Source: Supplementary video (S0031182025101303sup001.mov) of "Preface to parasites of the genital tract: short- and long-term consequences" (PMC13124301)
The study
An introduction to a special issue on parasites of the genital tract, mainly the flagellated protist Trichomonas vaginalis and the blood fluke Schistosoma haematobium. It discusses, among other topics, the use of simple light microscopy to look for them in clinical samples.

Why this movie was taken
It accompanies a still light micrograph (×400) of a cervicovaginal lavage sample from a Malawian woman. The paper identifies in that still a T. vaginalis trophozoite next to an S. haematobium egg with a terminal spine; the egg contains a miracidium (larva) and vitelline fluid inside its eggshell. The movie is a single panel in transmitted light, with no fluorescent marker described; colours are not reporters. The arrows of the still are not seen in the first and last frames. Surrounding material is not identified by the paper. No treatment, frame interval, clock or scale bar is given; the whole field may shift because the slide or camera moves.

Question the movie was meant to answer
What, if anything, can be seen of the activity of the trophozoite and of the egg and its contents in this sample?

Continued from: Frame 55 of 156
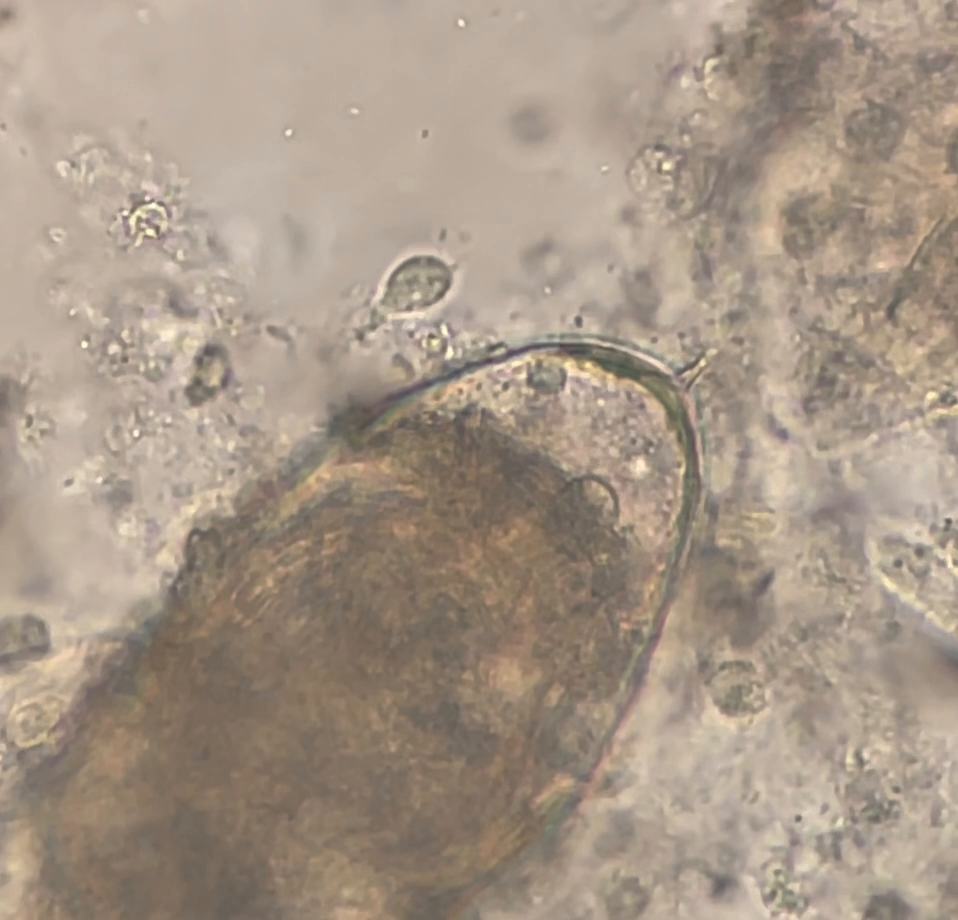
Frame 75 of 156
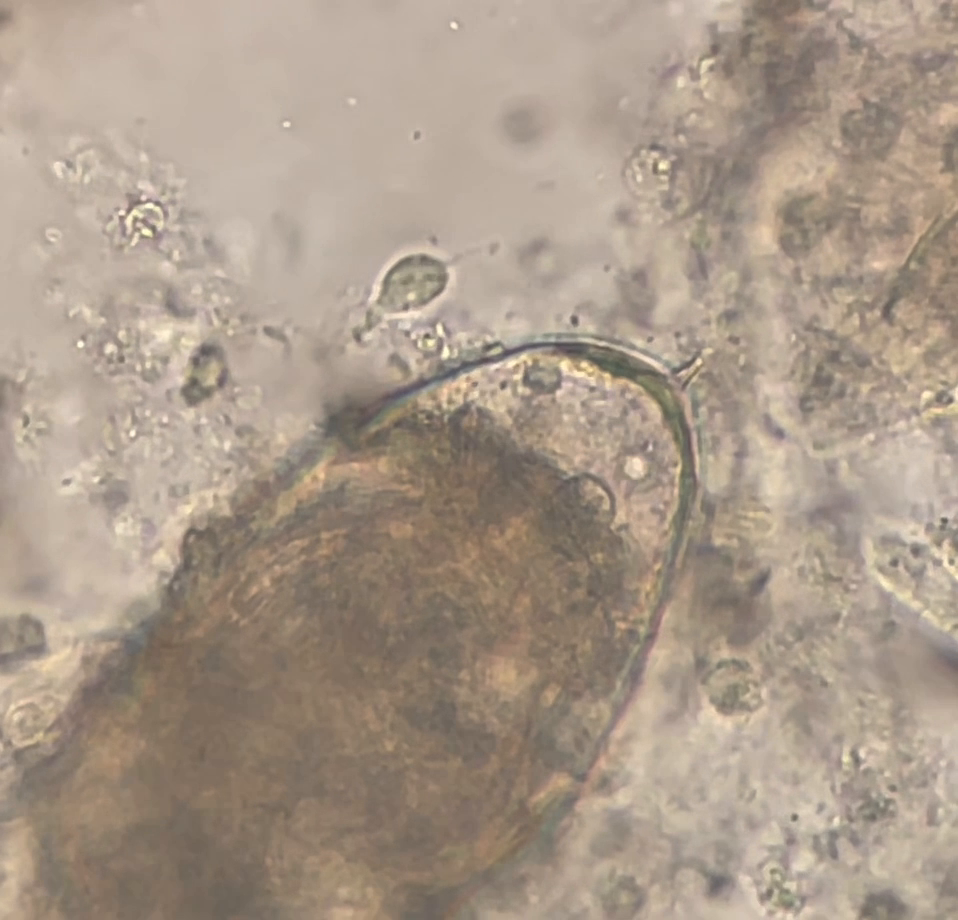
The probable trophozoite goes on beating in its place, with about five strokes over this interval. The filament rises from low on the egg's side to steeply away from it in frames 57 to 61, then in shorter, poorly resolved strokes from frames 63, 66 and 70, and reaches outward again at the end. The dark speck near its visible end returns with it in the well-resolved strokes and moves as it moves, so it rides on the flagellum more plausibly than it floats behind. The vesicle-like outline and shell barely change meanwhile, so refocusing is not the cause. The body stays beside the same debris.

A second particle lies free over the cell's far flank and drifts only slightly. Particles in the clear fluid shift a little in different directions, which fits Brownian motion rather than a current.

The miracidium remains inactive. The droplet enlarges into a bright disc without changing place, as focus would explain, and the granules around it jiggle without net flow; no larval contraction is visible.

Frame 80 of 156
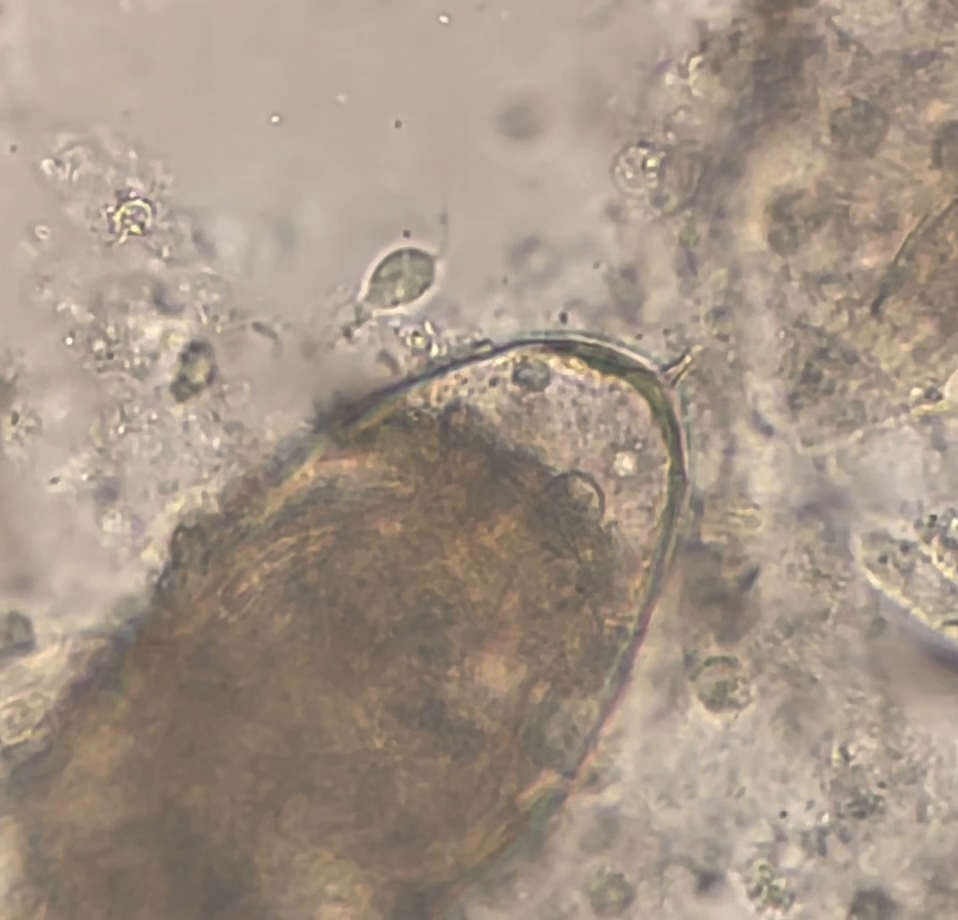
The probable trophozoite sweeps a flagellum across its free pole in one continuous stroke while the cell body stays in place. The filament first points outward at a low angle, on the egg's side, and steepens frame by frame away from the egg until it stands roughly 60° from where it began. The shell and spine stay similarly sharp, so refocusing cannot explain the re-aiming, and nearby free particles make only small, uncoordinated shifts, so a current bending it is unlikely. Dynein-driven bending fits best; with no known frame interval the beat rate cannot be given in seconds. The dark speck follows the filament throughout and the filament extends beyond it, so the speck sits partway along the flagellum, as a stuck particle, a bend seen in focus or a local thickening. The other speck, over the far flank, does not follow it and is loose. The stroke produces no swimming: the taper remains beside the same debris.

The miracidium shows no response; the dense body, inclusion and droplet keep their spacing while granules jiggle around them.

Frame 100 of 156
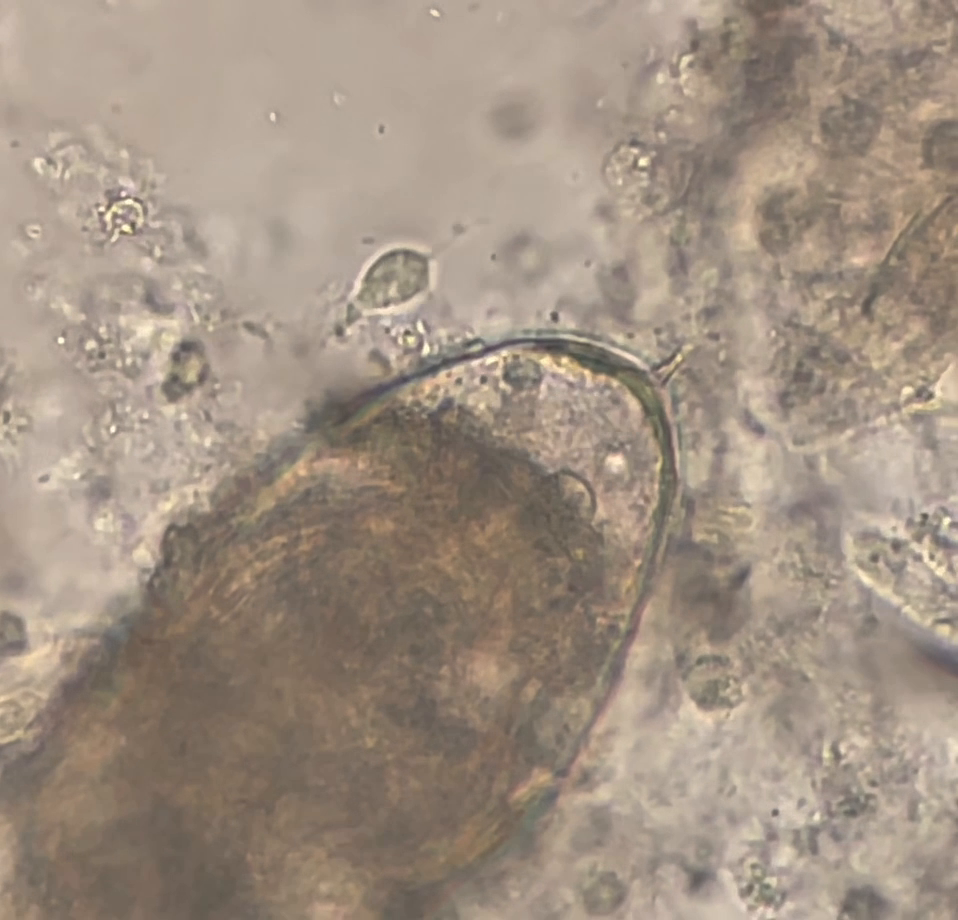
The probable trophozoite repeats the same one-way sweep at its anchored position. After the upright filament drops from view, it reappears low on the egg's side at frame 83 and rises over seven frames until it stands steep; a shorter stroke follows from frame 92, and another begins at 97. Each visible sweep runs from the egg's side outward and away from it. The way back takes only a frame or two and is not resolved, perhaps because the flagellum returns bent or out of the focal plane. Several anterior flagella moving together would look much the same.

The dark speck rises with the filament in each stroke and so is almost certainly carried by it. The loose speck on the far flank slides rearward along the cell by nearly half a cell length, about three times as far as particles out in the clear fluid, as expected if the beat drives fluid past the anchored body. The taper stays beside the same debris.

The miracidium shows no contraction, and the inclusion, droplet and vesicle-like outline keep their spacing while fine granules jiggle around them.

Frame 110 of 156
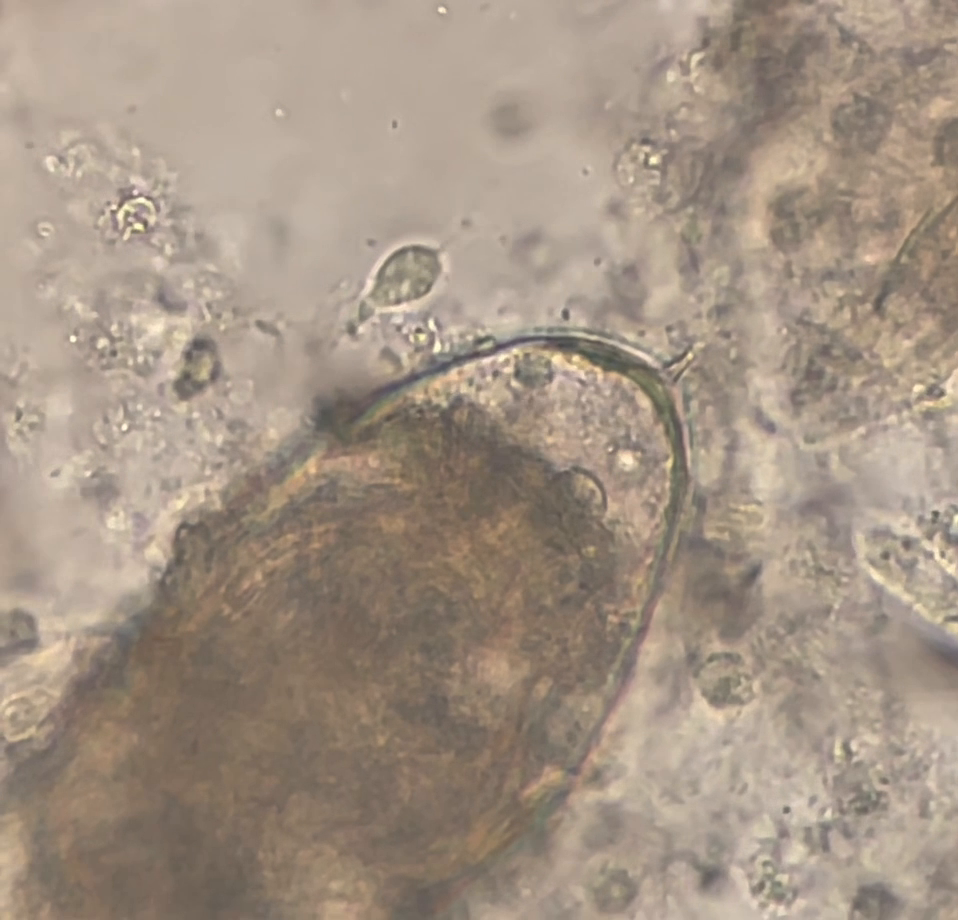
The probable trophozoite finishes one sweep and starts another without leaving its place. The filament, already partway up, steepens away from the egg until about frame 105, is lost for two frames with dark points at the pole, then reaches outward low on the egg's side and is rising again at the end, speck and all. The speck stays near the same point along the filament as it swings, as a particle stuck to a flagellum would. It could also belong to the flagellum: swellings along the flagella occur in a few percent of cultured *T. vaginalis* (PMC8630684), although they cannot be identified at this resolution.

A loose particle lying outward from the flagellar pole shifts clearly relative to the egg, while particles farther out hardly move, so the stroke is probably stirring the fluid there. The beat gives no travel: the taper stays beside the same debris. The softer rim and rounder body are probably focus.

The miracidium shows no contraction, and the droplet, inclusion and vesicle-like outline keep their spacing among the jiggling granules.

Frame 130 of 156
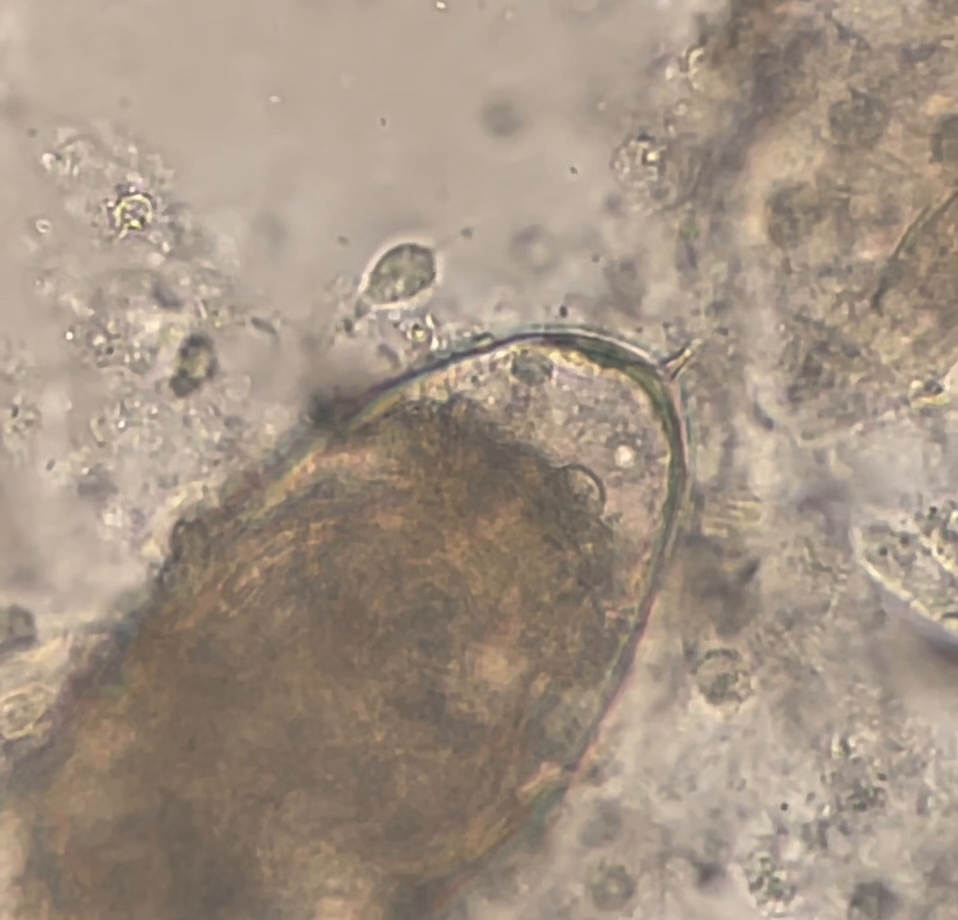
The probable trophozoite beats steadily in place, making two complete strokes and starting a third. After the stroke in progress ends, the filament rises from low on the egg's side to nearly upright in frames 115 to 120, does so again from 122 to 127, and reaches outward once more at the end. The dark speck stays near the same part of the filament each time, so the two travel together. In frame counts the strokes are regular, seven or eight frames apart; whether that is fast or slow in seconds is unknown.

The loose speck on the cell's far flank moves on toward the taper by about a third of a cell length, more than particles out in the clear fluid, which shift by smaller amounts and not all the same way. Flow driven by the beat is the likeliest cause. The cell itself stays fixed and its taper stays beside the same debris, so the thrust is resisted there. The body looks slightly rounder and more granular, which focus could explain.

The miracidium still shows no contraction; the droplet, inclusion and vesicle-like outline keep their spacing while granules jiggle in the fluid around them.

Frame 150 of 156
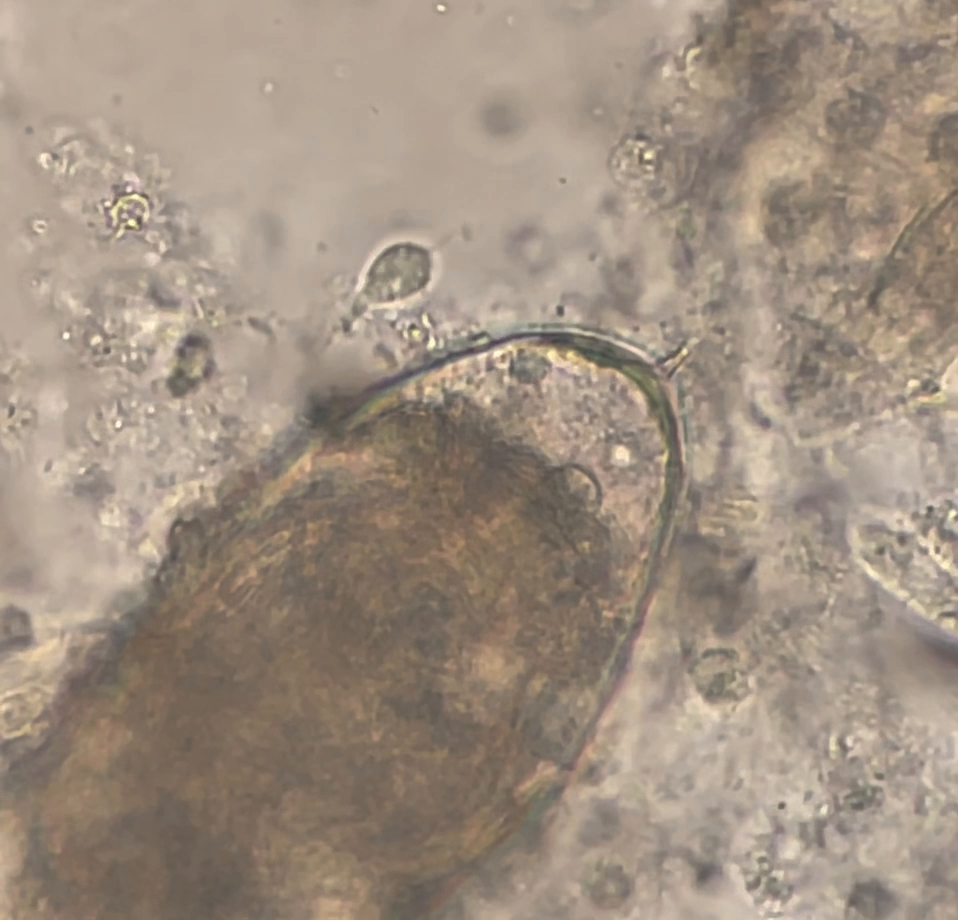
The probable trophozoite stays anchored and keeps beating, with strokes that become shorter and less completely seen. The filament and its speck swing from low to raised in frames 129 to 133 and again in 136 to 139; after that the filament is caught only for a frame or two at a time, at 142, 146 and 150, each time extended at an intermediate angle. The strokes come closer together in frame counts, so more of each may now fall between frames or outside the focal plane. The body changes from a pointed oval to a teardrop with a rounder flagellar end, as a pliable cell rocking about its anchor would, with focus possibly contributing.

The loose speck on the far flank goes on toward the cell's rear, a little farther than most particles in the clear fluid, several of which also creep away from the egg, so stirring and drift both contribute.

The miracidium remains still: the droplet, inclusion and vesicle-like outline keep their spacing within the intact shell, and the granules around them jiggle without streaming.

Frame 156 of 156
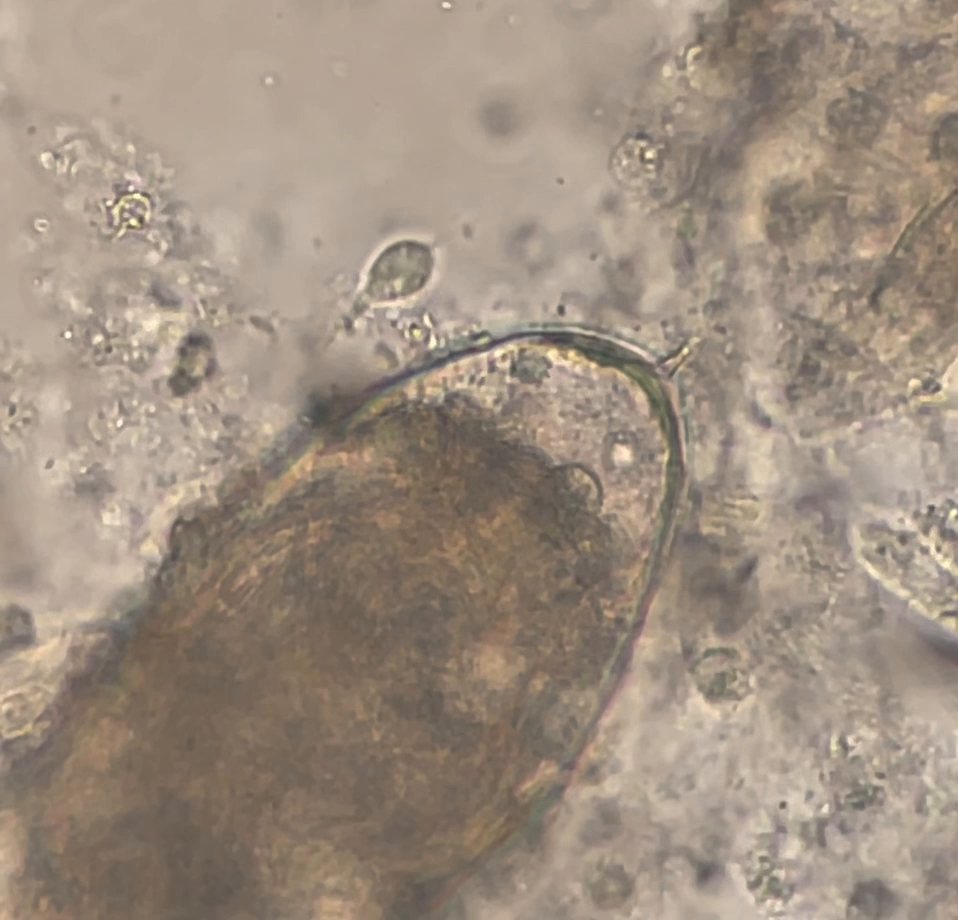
The probable trophozoite ends the movie still anchored and still beating. Its filament reaches outward with the dark speck near its visible end and steepens slightly over frames 150 to 152; both drop out of view for two frames, and both return lower, on the egg's side, at 155, beginning another stroke, while the eggshell stays similarly sharp. Their shared disappearance and return fit a flagellum carrying the speck through the focal plane. In the last frame the speck remains clearer than the filament. The body rounds briefly, then regains a pointed flagellar end, a small change that flexing or focus could explain. The taper never leaves its debris, so the stroke moves fluid at most; tethering and a weakened beat both remain possible.

The miracidium shows no contraction, and the droplet, inclusion and vesicle-like outline keep their spacing. Over the movie the only motion found inside the egg is the jiggling of granules, which needs no living larva, so it may be quiescent, immature or dead.

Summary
Two genital parasites lie side by side: a spined *Schistosoma haematobium* egg and a cell that is probably a *Trichomonas vaginalis* trophozoite. The trophozoite normally swims by dynein-driven flagella; the miracidium normally stays enclosed until fresh water triggers hatching. No frame interval is given, so times are frame numbers.

The cell beats throughout. In frames 1 to 22 a filament at its free pole lies low on the egg's side at frames 4, 8, 12, 16 and 20, swings away from the egg one frame later and then disappears. Focus drifts over frames 10 to 22, but not with that rhythm. Strokes continue, less regularly, to frame 48. From 49 to 139 many are seen as smooth sweeps, often 40 to 75 degrees and always in the same direction, most of them six to ten frames apart from 74 on; later strokes are shorter. Throughout, the body stays beside one clump of debris.

Inside the egg, the dense body, probably the miracidium, neither contracts nor turns, and the visible shell stays intact. From frame 23, when focus allows a test, fine granules in the vitelline space jiggle at random without streaming.

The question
The movie answers it for the trophozoite. It is very likely alive: its filament repeats the same stroke more than 20 times while the shell stays similarly sharp for most of the movie, and a blank area of fluid shows no such pattern. It does not swim. The beat rate in seconds, the number of flagella and an undulating membrane cannot be resolved, and the identification rests on shape and the paper's still.

For the egg, no larval activity is seen. Inclusion, droplet and vesicle-like outline keep their places, and no local flicker such as active flame cells would give stands out, although the opaque body could hide it. In another study of lavages from Malawian women, many eggs showed active flame cells or a twitching larva (PMC13124292). Their absence here cannot separate a quiescent, immature or dead larva; the granule motion needs no life.

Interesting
1. The anchored cell probably pumps fluid. A loose speck is carried from the flagellar pole and slides about a cell length rearward along the far flank between frames 61 and 133, several times as fast as particles in the clear fluid. The body may be adhering, snagged on its axostyle tip, or too weak to pull free. Staying put and beating are clear; pumping is moderately supported. Tracer beads and high-speed phase contrast would test it.

2. A dark speck rides the flagellum in well-resolved strokes from frame 50 to 156, with filament sometimes visible beyond it. It could be stuck debris, a bend in focus, or a flagellar swelling, which electron microscopy found in 1–11% of cultured *T. vaginalis* and more often after attachment (PMC8630684). That it moves with the flagellum is fairly sure; its nature is a guess. Electron microscopy would decide.

3. The cell body is only about one-sixth as long as the egg is wide. With usual egg widths of 40–50 μm (PMC8741037) it would be about 7–9 μm, near the lower end for *T. vaginalis*. It could be a small trophozoite or another flagellate; confidence is low without a scale bar. A calibrated image with species-specific PCR would decide.

4. The vitelline space is fluid enough for granules to wander, yet its inclusion and thin-walled vesicle stay put, so these may be held to the larva or shell. In *S. japonicum* this space holds vacuoles, lipid bodies and a granular matrix (PMC2575399), which would fit; vitelline remnants or degeneration are alternatives. Focal sectioning, viability dyes and a fresh-water hatching test would help.

